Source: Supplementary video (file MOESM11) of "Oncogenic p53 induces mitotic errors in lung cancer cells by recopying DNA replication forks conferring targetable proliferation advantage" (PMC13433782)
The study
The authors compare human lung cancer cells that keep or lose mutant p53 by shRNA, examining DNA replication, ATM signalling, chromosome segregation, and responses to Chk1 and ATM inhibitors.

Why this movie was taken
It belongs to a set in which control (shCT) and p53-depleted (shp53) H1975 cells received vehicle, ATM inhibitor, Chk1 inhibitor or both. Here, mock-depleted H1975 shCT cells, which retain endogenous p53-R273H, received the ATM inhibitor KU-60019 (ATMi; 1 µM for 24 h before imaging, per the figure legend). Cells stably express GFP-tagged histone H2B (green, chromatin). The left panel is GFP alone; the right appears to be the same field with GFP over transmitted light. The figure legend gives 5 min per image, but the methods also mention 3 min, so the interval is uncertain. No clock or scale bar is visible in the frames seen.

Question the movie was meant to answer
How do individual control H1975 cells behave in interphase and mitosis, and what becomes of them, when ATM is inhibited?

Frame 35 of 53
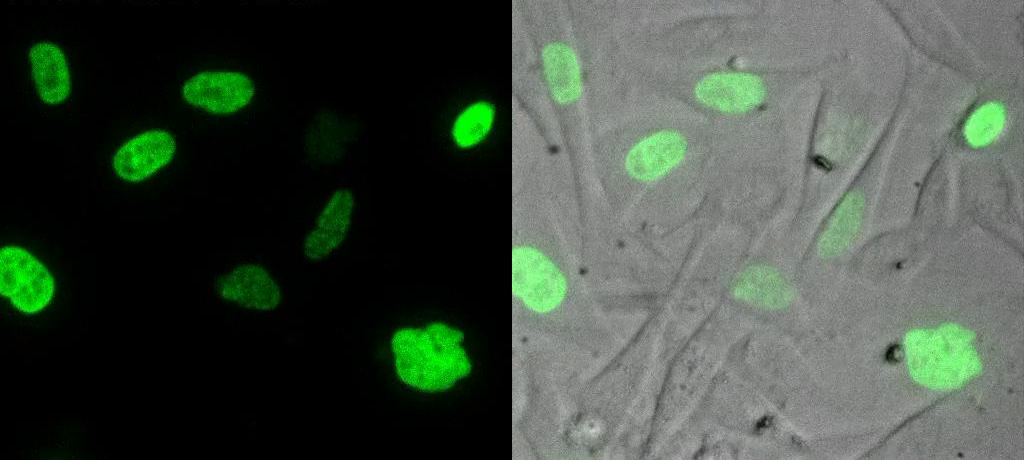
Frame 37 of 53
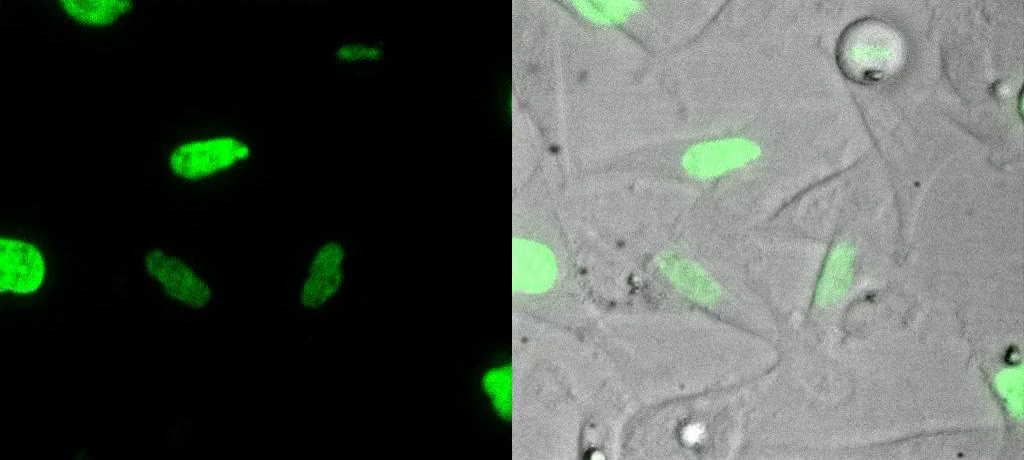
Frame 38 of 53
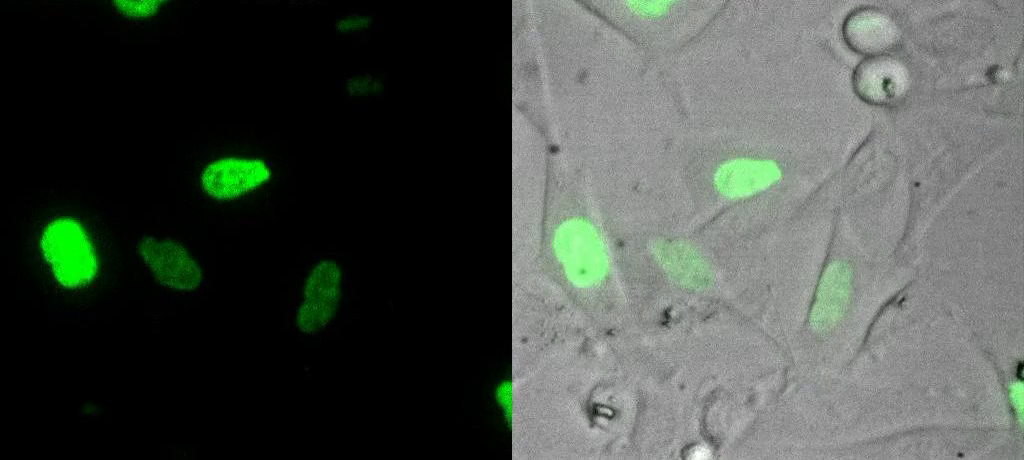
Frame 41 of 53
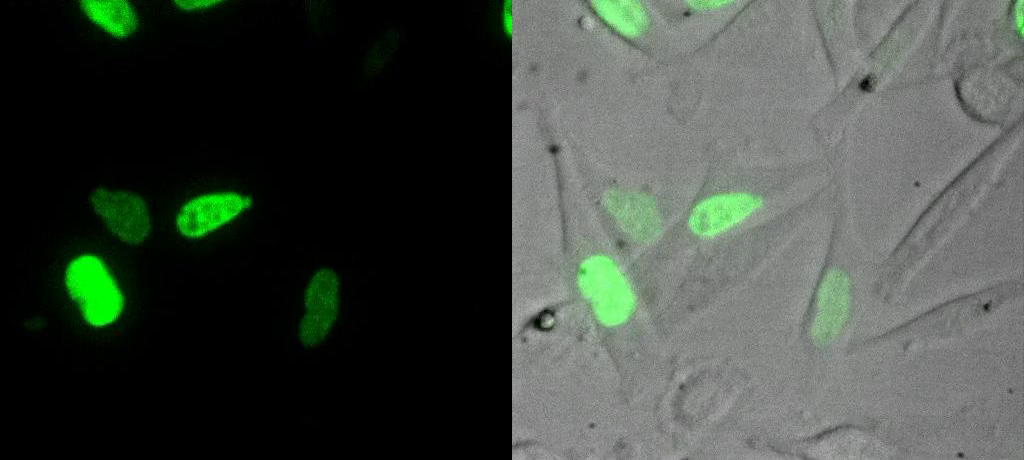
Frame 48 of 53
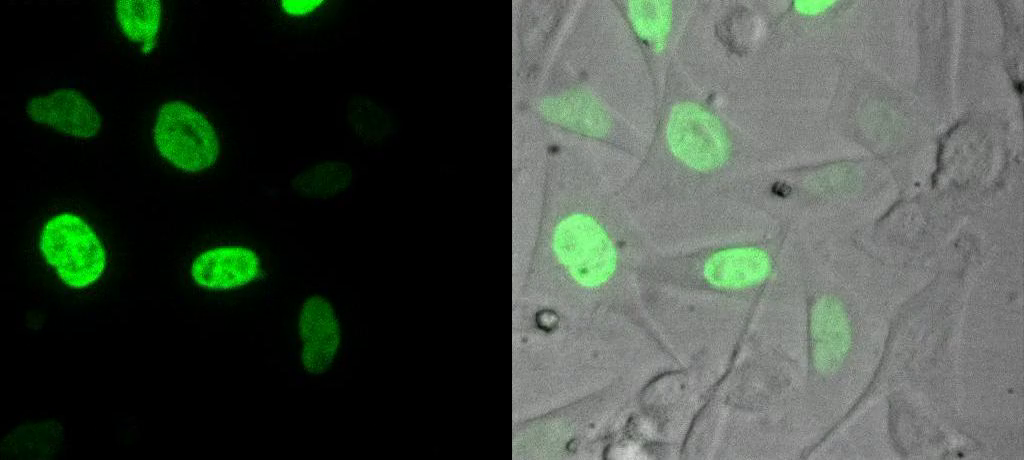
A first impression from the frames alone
A chromatin knob arises on a smooth interphase nucleus and keeps to one nuclear pole while the cell turns and reverses direction. Seen: the nucleus is a smooth oval in frames 35-36. It gains a tip knob in frame 37 as it narrows and brightens. The knob is flattened or hidden in frame 38, is on a thin neck in frames 39-45, and is still present in frame 53. The nucleus first drifts away from the knobbed end (about frames 37-44), then partly back toward it (about 45-47), then away again, so the knob is sometimes trailing and sometimes leading. Nucleoli are visible throughout most of this, so no mitosis intervenes. Known: compression, migration and actin contraction can herniate chromatin through weak sites in the lamina. Inference: a fixed pole despite reversals suggests a lasting structural weak spot made during one squeezing event, rather than a bulge continually pushed out at the front or rear. ATM loss could lower lamina stiffness or slow repair, but knobs also occur in the vehicle movie, so causation is open.

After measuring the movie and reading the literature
A lasting bump forms on a moving nucleus
In one of the filmed lung cancer cells, a smooth nucleus elongated as it moved, grew a small chromatin bump at one end without dividing, and kept it at that end although the cell changed direction, much as ordinary long-lived nuclear blebs are already known to behave.

This rests on one nucleus and one birth. No lamina or rupture marker, no z-stack and no birth rate were available, so cause and mechanism are untested.

Nuclei sometimes herniate: chromatin pushes through a weak patch of lamina and leaves a small bleb. The first reader proposed that one H1975 nucleus under ATM inhibition gained such a knob in interphase and kept it at one pole while the cell reversed.

The knob is real. The nucleus is a smooth oval in 7 of 7 frames, 30-36, and a knob is present in frame 37 at two thresholds. In that interval the nucleus narrows from 42 to 36 px and lengthens from 66 to 76 px. Its texture in frame 35 matches later frames at r 0.55-0.79, against at most 0.49 for other nuclei, although the direct 36-37 match is weak, at 0.39. The knob is reduced to a blunt corner in 38, nearly hidden in 46, and returns. In 14 of 14 cleanly measured frames it lies on the same side, about 10 degrees from the long axis with a spread of 4.6, while its direction in the image spreads 19 (frame 44 excluded for a touching neighbour). The cell turned only about 65 degrees.

Two details of the first account are wrong. The brightening in 37 is shared by the whole field. And the nucleus moved toward, not away from, the knob end as the knob appeared. Of 17 steps, 5 went toward the knob end, 9 away and 3 neither, relative to the image, because drift could not be measured independently.

The best explanation is an ordinary nuclear bleb at a high-curvature pole. Published work has the parts: lamin-B thins at the poles of lung cancer nuclei in plain culture and progeria-cell blebs sit mostly at poles; interphase blebs last hours, often until mitosis, and survive loss of actin force. Keeping the site through reversals follows from that. The main surviving rival is a bud hidden above or below one optical plane; the Methods describe a spinning-disc system.

ATM inhibition softens nuclei in other cells, but nothing here tests it. None of 4 surveyed movies gave a second clean birth. Two vehicle knobs came from one faulty division; a nub in p53-depleted, ATM-inhibited cells was born out of view.

The source paper scores mitotic errors, micronuclei and death, and I found no report of this knob. It is one well-documented example of known behaviour.

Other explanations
1. A pre-existing bud or micronucleus above or below the plane that came into view at 37: about 13%. For: spinning-disc system in Methods, focus/brightness change at 37. Against: 7 smooth frames during in-plane turning; later a joined knob at one site. Not excluded without z.
2. Mitotic bridge remnant: about 4%. For: 2 of 2 traceable vehicle knobs arose this way. Against: no division of this nucleus in 30-53 and smooth in 30-36; its earlier history is partly cut by the top edge.
3. Another nucleus swapped in: about 2%. For: 46 px step, 36-37 r = 0.39. Against: 35 versus 37-53 r = 0.55-0.79.
4. A bulge continually pushed at the front or rear: about 2%. Against: of 17 steps in a check, 5 toward and 9 away with the knob kept. For: away steps are commoner, so a mainly trailing knob is not fully excluded.
5. Saturation or compression: under 1% (270 saturated pixels in 37; 0 in 39 and 8 in 40, with the knob visible).
ATM inhibition as contributor: untested; ATM loss lowers lamin A and softens nuclei in other cells.

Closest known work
Nearest: PMC13761373 (opened): live MEF and HT1080 nuclei; blebs form in interphase, last hours, often until mitosis (HT1080 mean 13.1 h), survive actin depolymerisation and isolation, and are plastic deformations. Same: interphase birth, persistence. Differs: NLS-GFP and other cells; the passages read do not plot bleb angle against cell movement. That plot, for one H1975 nucleus, is all that is left as new.
PMC8928808 (opened): lamin-B thins at poles of A549 lung cancer nuclei in 2D; progeria-cell blebs sit overwhelmingly at poles; aspiration dilutes lamin at the leading tip. Same: pole, elongation. Differs: no single bleb followed through reversals in the passages read.
PMC9198445 (opened): ATM inhibition (KU-55933 10 uM, 48 h) lowers lamin A and raises deformability. Differs: drug, dose, cells, constrictions.
PMC3206950 (opened): interphase chromatin budding with cytoplasmic blebbing in COLO 320DM. Differs: rounded, blebbing cells.
PMC11883270 (abstract only): bleb DNA density about half the body; my knob/body ratio of about 0.5-0.65 is blurred and only loosely comparable.

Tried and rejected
Stage drift by transmitted-light phase correlation: locked onto a fixed camera pattern, so movement is relative to the image, not proven relative to the dish. Automated knob survey: found the target in 10 of 17 knobbed frames, but many other hits were tapered ends, overlaps or dim-nucleus noise; hits (23 of 264 main, 32 of 248 vehicle, 6 of 207 shp53 vehicle, 20 of 161 shp53+ATMi, 2 of 156 shCT ATMi+Chk1i nucleus-frames) are not rates and show no excess in the main movie over vehicle. Darkest-nucleolus landmark: it gave no tight body-frame angle (SD about 14 degrees against 17 in the image, my arithmetic on), apparently because the darkest spot switches; long axis and texture used instead. Raw axis test with frame 44 included failed (SD 40 degrees) through a touching neighbour. Gain view found no faint knob in 33-36.

